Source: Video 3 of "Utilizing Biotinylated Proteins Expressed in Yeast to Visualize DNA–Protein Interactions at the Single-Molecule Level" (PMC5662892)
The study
The authors biotinylate proteins in budding yeast, purify them, label them with streptavidin-coated quantum dots (Qdot705) and image them with DNA by total internal reflection fluorescence microscopy. One test protein is RPA, a single-strand DNA-binding protein.

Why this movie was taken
It is the control without RPA. No cells are filmed. Single-stranded DNA, biotinylated at its 5' end, is tethered to a PEG/biotin-PEG coverslip in a flow cell. Streptavidin-coated Qdot705 alone (0.1 nM) was pumped in, incubated for 5 min, and the excess flushed out. Single greyscale panel: bright signal is Qdot705 emission under 405 nm excitation; no DNA stain is described for this experiment. General settings: 100 ms exposure, 100 ms interval, flow 100 µl/min, drawn left to right in the paper's scheme. 51 frames; no clock is printed. Scale bar 20 µm.

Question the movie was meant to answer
Without RPA, what Qdot signal is present, how is it arranged, and how does it behave over time?

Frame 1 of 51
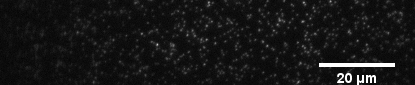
The system is a stripped-down version of the single-stranded DNA that replication and repair expose. Each strand is held to the coverslip by biotin at its 5' end, leaving the rest free in the flow. In cells, RPA rapidly coats such DNA, removing its secondary structure and shielding it from nucleases. In other single-molecule work, ssDNA without RPA stays highly compacted and flow cannot stretch it (PMC3912175). Here RPA is absent, so the control asks whether streptavidin-Qdots alone can bind in a way that mimics RPA on DNA.

Many Qdots remain after the wash, so the surface is not free of RPA-independent binding. They sit as separate, roughly diffraction-limited puncta, with some close pairs and small clusters but no continuous lines aligned with the flow, as many Qdots along an extended strand would give. Streptavidin has probably captured unoccupied biotin on the biotin-PEG, with some nonspecific adsorption possible; the unstained DNA cannot be located, so binding to it is not excluded. Brighter puncta may hold several Qdots, or dimmer ones may be partway through a blink. Toward the upstream side of the drawn flow the puncta are not only fainter but smeared, so that side is partly out of focus and the apparent thinning need not mean fewer Qdots. Whether they are firmly held needs later frames.

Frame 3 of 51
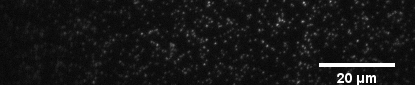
The Qdots are held at the surface: over these few tenths of a second most puncta keep their positions and their spacing to neighbours. A free Qdot in solution would probably diffuse a micrometre or more within one exposure and blur, so these are bound, which fits the earlier guess of streptavidin capture by surface biotin. Stillness alone cannot separate that from adsorption to the glass or from a Qdot stuck to a collapsed strand close to its anchor.

What changes is emission. One bright punctum left of centre dims sharply by the third frame, while part of a cluster right of centre brightens and stays brighter, each without moving. This suggests blinking, in which a Qdot's charge state switches its emission off and on, rather than unbinding and rebinding. Near that cluster, a short row about 1.5 µm long becomes clearer, probably neighbouring Qdots switching on, not DNA being stretched.

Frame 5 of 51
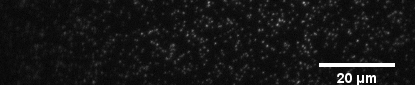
The surface-held Qdots keep switching their emission while the population stays in place, so this interval strengthens the case for blinking. Within the right-hand cluster region, one punctum beside the cluster is dark at first, then lights up and stays on, while others fade without shifting. Capture of a leftover Qdot could also produce such an appearance, but the wash makes this less likely.

The short row tests whether this is DNA. Its outer part fades by the current frame, leaving one punctum in its original place. A recoiling strand would probably carry its Qdots back toward the anchor, so separate neighbours blinking fits better. One pair about 1 µm apart also looks like a hop, one punctum appearing as the other dims, yet a faint signal remains at the first site, suggesting two emitters. A bright punctum nearby dims and becomes elongated, probably two unresolved Qdots. No flow-aligned lines form without RPA.

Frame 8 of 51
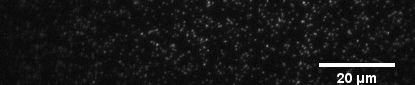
The Qdots stay fixed while individual emitters keep switching, and one site now gives better evidence that this is blinking. In the area left of the right-hand cluster, a dim neighbour of a steady punctum lights up, vanishes in the next frame, then returns in the same place. Unbinding followed by recapture at that spot within about 0.2 s is unlikely.

Elsewhere, one punctum of a diagonal trio almost goes dark in the current frame, leaving only a faint trace, while its brighter neighbour is unchanged. Two others switch on beside an unchanged one and remain lit. Within the cluster, one member brightens and then falls steeply without its neighbours moving, as expected if several Qdots switch independently.

A Qdot held by streptavidin–biotin should rarely leave on this timescale, since that bond typically lasts hours to days. Detachment of a weakly adsorbed Qdot remains possible where a spot only disappears. The population still forms no flow-aligned lines.

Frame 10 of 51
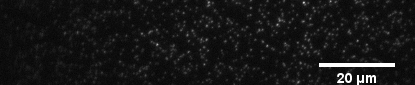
The surface-bound Qdots show no sign of moving over these 0.2 s, and neighbours keep switching independently. Beside one steady punctum, a partner about 0.7 µm away goes dark for one frame and then returns to the same spot, a second site where blinking explains the signal better than loss and recapture. A nearby vertical trio stays lit in place, so a focus or illumination change cannot explain the switching.

An elongated punctum shrinks to a single spot at its original end as its other half goes dark, supporting two unresolved Qdots. In a small group, two of three members disappear one after the other; blinking or detachment could do this, and only a return would decide.

A faint oblique row about 1.4 µm long weakens and reappears without shifting, which gives no sign of a strand recoiling or stretching. Because some Qdots are dark at any moment, a single frame probably undercounts the RPA-independent background.

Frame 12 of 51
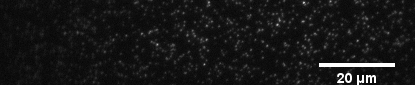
The Qdots stay where they are bound, and switching on and off balances across the whole surface. In the area that changed most, between the field's centre and the right-hand cluster, gains catch the eye. Beside a lone punctum, two neighbours about 0.5–1 µm away light up within one frame and stay lit; a pair gains a third member, first faintly and then more brightly; and two more puncta appear together in the current frame. Against these gains, one punctum goes dark and stays dark, and another dims.

Local filling by late capture would be one reading, but field-wide about as many sites go below detection as rise above it over these 0.2 s (36 against 37), and the number lit stays near 335. Continued capture from solution should raise the count everywhere, whereas a fixed population of blinking Qdots should leave it level, as here. Blinking is therefore the better explanation, with the local gains probably chance, although an occasional capture cannot be excluded. The new puncta form scattered groups, not flow-aligned lines.

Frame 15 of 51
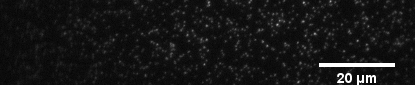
The bound Qdots keep their places over these 0.3 s, and around the right-hand cluster both gains and losses occur. A partner lights up about 0.7 µm from a steady punctum and stays on, while a member of a small trio goes dark for the last two frames and another member fades. Across the field the number of lit sites again stays near 335, so the lack of net filling fits blinking better than continued capture.

Within the cluster, an elongated punctum loses one half while the other stays put, and a faint emitter beside it appears, vanishes and returns at the same spot. Their nearest bright neighbour hardly changes, so these are probably separate Qdots, each switching its own charge state. The Qdot that went dark in the trio could instead have detached. Still no row of puncta stretches along the flow, so streptavidin-Qdots alone give a scattered, flickering background.

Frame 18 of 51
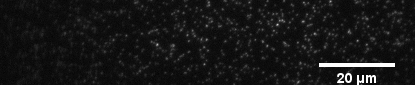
The Qdots remain bound in place over these 0.3 s, and one small group shows several emitters switching independently. The upper member of a vertical pair goes dark for one frame, then returns faintly at the same spot, another site where blinking explains the signal better than loss and recapture. Its lower neighbour stays put but becomes elongated when a second emitter lights up about 0.6 µm away and remains on, probably an adjacent Qdot that had been dark.

A curved chain of four puncta is a useful check on DNA: one inner member goes dark in the current frame while the others keep their positions. A strand retracting or swinging in the flow should probably have moved several of them together. Left of centre, a punctum doubles in brightness and stays bright. This is the site that was among the brightest at the start and dimmed by the third frame, so it is returning to a level it had before, by a recovered Qdot or an unresolved neighbour switching on; a newly captured Qdot is not needed.

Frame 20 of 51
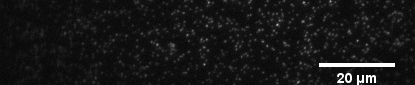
The bound Qdots still switch one by one without leaving their sites, and some drop to a lower brightness, not to darkness. In the area left of the right-hand edge group, the brightest punctum falls steeply within one frame, leaving a dim pair in its place for both later frames. One of several unresolved Qdots probably switched off, though a single Qdot entering a dimmer charge state could look similar. Left of centre, the punctum that had just recovered dims again in place.

The inner member of the curved chain, dark until now, relights in the current frame at its original site at full brightness, so it had blinked and not detached. In a tight trio, one member weakens and recovers at its original spot while the other two then fade, which separates their switching. One member of a close pair goes dark and stays dark, so detachment is possible there, while a few other puncta light up nearby. An oblique row about 1.5 µm long fades and partly recovers without shifting, again giving no sign of moving DNA.

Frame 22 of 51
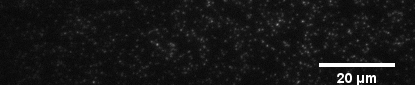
The Qdots stay bound at their sites, but most now dim together over 0.2 s across most of the field, unlike the independent switching seen so far. Their punctum signal falls by about a quarter, yet the total light from the field barely changes and the spaces between puncta brighten. The Qdots are therefore emitting as before and their light is being spread by a loss of focus; weaker excitation or mass release would have removed light. Left of centre, a compact cluster and a bright punctum to its lower right both weaken without moving.

Individual switching continues beneath this decline. One punctum lights up beside a close pair and then dims, two dim neighbours below the cluster become clearer and persist, and another emitter about 0.6 µm from a very faint one appears in the current frame. These gains against the trend probably reflect blinking, with late capture still possible.

An oblique row about 3 µm long also fades, but its remaining members hold their places, giving no sign of a recoiling strand.

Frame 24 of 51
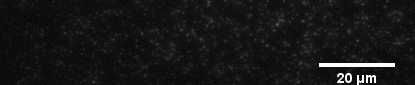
The Qdots remain at their binding sites while the punctum signal falls further, to about half its early level, with total light almost unchanged. The focal plane has shifted, and the excitation has not noticeably weakened. The clearest sign is on the faint upstream side of the drawn flow: the Qdots there, smeared before, are now compact, while those in the rest of the field broaden and the compact cluster left of centre becomes a diffuse patch. Focus has moved toward one part of a tilted or curved field and away from the rest. The surviving puncta keep their spacing, so this does not look like Qdots being washed away.

Independent switching is still detectable just right of the field's centre. One member of a small group goes dark within a frame and stays dark, while the Qdot below it persists and one to its right becomes relatively clearer. Nearby, a faint punctum appears, then a second lights up about 0.7 µm away, against the general decline, probably by blinking. A lone dim punctum also vanishes, but with focus worsening, detachment, blinking and loss below detection cannot be separated.

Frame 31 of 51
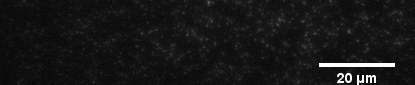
The Qdots stay bound at their sites, and the shared fading ends at the start of these 0.7 s: punctum signal settles at a bit under half its early level and then holds, as a focal shift that has stopped would give. Release of Qdots should have gone on lowering it.

One pair gives a useful test of apparent motion. Right of the compact left-of-centre cluster, a bright punctum fades over a few tenths of a second to a faint patch as another lights up about 1.3 µm away, in the direction the scheme draws flow. Alone, that could look like a Qdot carried downstream on an extending strand. But the second site stays lit while the first recovers in place, so by the current frame both shine, as both did at the start of the movie: two fixed emitters, probably blinking independently.

Nearby, an oblique row persists without extending or recoiling. Another punctum fades over several frames and one goes dark without returning, so detachment is possible there, though weak emitters in a soft-edged field may simply be undetected. One punctum appears only in the current frame, by blinking or late capture. Still no flow-aligned lines of many Qdots form without RPA.

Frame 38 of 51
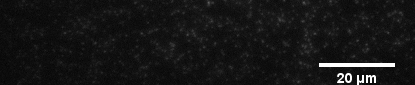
The Qdots stay bound over these 0.7 s, and no net gain or loss stands out above the flicker, so neither continued capture nor mass release is evident. In a group right of the field's centre, the side pointing downstream in the paper's scheme fades, leaving a narrower spot, then returns at the same place about 0.2 s later. A strand shortening and re-extending could look similar alone, but neighbouring puncta hold their positions, so an adjacent Qdot blinking is more likely.

Just below this group, one punctum flickers and ends dim; another drops to near the detection limit and does not clearly recover, so detachment remains possible. The population is still faint and soft-edged, which limits that judgement.

Further right, a loose column of puncta persists across the drawn flow direction, not along it. It is probably a chance or patchy arrangement of surface-bound Qdots, as DNA stretched by that flow should lie the other way.

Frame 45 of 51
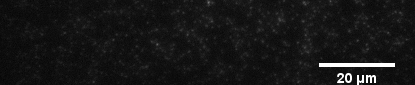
The Qdots remain bound over these 0.7 s, and one of them answers an earlier doubt. Below the right-hand cluster, the punctum that had faded almost to the detection limit relights at its original site partway through and stays lit, after about 0.7 s of very weak signal. It had probably blinked and not detached, so even a long dark period does not show that a Qdot has left.

A group just right of the field's centre gives a second test of apparent hopping. One punctum fades as another lights up about 0.8 µm away, across the drawn flow direction, but both then shine together. As with the earlier pair, two fixed emitters blinking fits better than one Qdot moving on a strand. Nearby, a punctum dims for two frames, recovers at its original site, then drops out again in the current frame. A close pair also disappears and faintly returns in place. Another neighbour fades and does not clearly recover, so detachment is possible there.

Left of centre, a punctum brightens and stays brighter while the adjacent cluster weakens. That punctum has been lit there since the first frame, so this is fluctuating emission and not late capture. Faint, soft-edged signals still make counts unreliable, but the RPA-free Qdots form no extending or retracting lines along the flow.

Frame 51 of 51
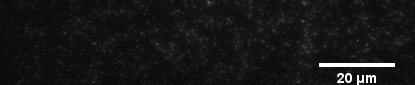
The Qdots stay bound to the end, and over these 0.6 s their emission shifts at fixed sites. Left of the loose column, one member of a group dims while its neighbour about 1 µm downstream in the drawn flow direction persists; by the current frame that neighbour is the clearer one. This could pass for a Qdot sliding along DNA, but both sites were lit at the start, so independent blinking fits better. A separate punctum brightens in place as another below it fades over the last two frames, so a uniform focus or illumination change cannot explain both. Detachment of the fading one is not excluded. A short oblique group changes brightness without travelling.

Across about 5 s, streptavidin-Qdots without RPA give a scattered, mostly immobile, flickering background, probably held by surface biotin. No flow-aligned lines form, so such lines with RPA would be hard to attribute to Qdots alone. Isolated puncta would not be diagnostic, and unstained DNA leaves some binding to strands possible.

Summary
Single-stranded DNA tethered by one biotin models the strand that replication and repair expose and RPA normally coats. Here RPA is absent, so any Qdot signal must come from RPA-independent binding. At 0 s hundreds of Qdots remain after the wash as scattered puncta, about 330 clearly lit in any one frame. They are probably held by streptavidin on unoccupied surface biotin, with some adsorption possible. From 0 to about 1.9 s they keep their positions and the number lit stays level while individual emitters dim, vanish and return. Of 188 bright sites, 46 go dark at least once, and 49 of 56 dark spells end at the same site within this period, as expected of blinking. From about 2.0 to 2.4 s most puncta fade together to a bit under half their signal and broaden, while total light is unchanged and Qdots on the previously smeared upstream side sharpen. This is a focal shift, not release or weaker excitation. The signal then holds to 5.0 s and switching continues. Two apparent hops, by about 3.0 and 4.4 s, resolve into pairs of fixed emitters, and a Qdot that nearly vanished at about 3.3 s relights in place at about 4.0 s. Times assume 0.1 s per frame; they would double if the stated interval follows each exposure. The unstained DNA is never seen, so its presence and shape remain unknown.

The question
Without RPA, Qdot signal is plentiful: scattered puncta with pairs and small clusters, but no lines along the drawn flow direction (frames 1, 10 and 18 show this best). In the in-focus frames no alignment along the flow exceeds chance. The same search readily finds the beaded lines, tens of micrometres long, in Video 1 of this paper, which has no caption, so its protein is not confirmed here. Most Qdots are immobile and flicker in place; frames 8, 20 and 31 support blinking over movement. The movie answers arrangement and short-term behaviour clearly, but the source of binding only partly. Defocus after frame 20 makes late counts and detachment unreliable (frames 31 and 51). Flow during recording cannot be confirmed. The control therefore argues against Qdots alone producing lines, but an isolated punctum would not demonstrate RPA.

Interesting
First, Qdot retention without RPA is substantial. Accessible biotin on the surface could be capturing streptavidin, which would also compete with biotinylated RPA for Qdots. Retention is certain, its cause only probable. Compare surfaces lacking DNA or biotin-PEG, and Qdots presaturated with free biotin.

Second, neighbouring Qdots can mimic a protein hopping or sliding on DNA when one dims as another brightens. I am fairly confident, because both sites shine together in the clearest cases. Localise each emitter over longer, focus-stabilised recordings, and test whether a blinking suppressor such as β-mercaptoethanol, which keeps Qdots in their bright state for more of the time (PMC3432116), removes the apparent hops.

Third, the eye finds patches and short oblique rows, including a loose column across the drawn flow, but spacings between Qdots from about 1.6 to 5 µm match random placement in this one field, as do their directions. The patches are therefore probably chance; uneven biotin-PEG or DNA density is possible but not shown, and closer spacings are hidden by optical resolution. Label the free DNA end with a separate dye, map it against the Qdots, and repeat the comparison over several fields.

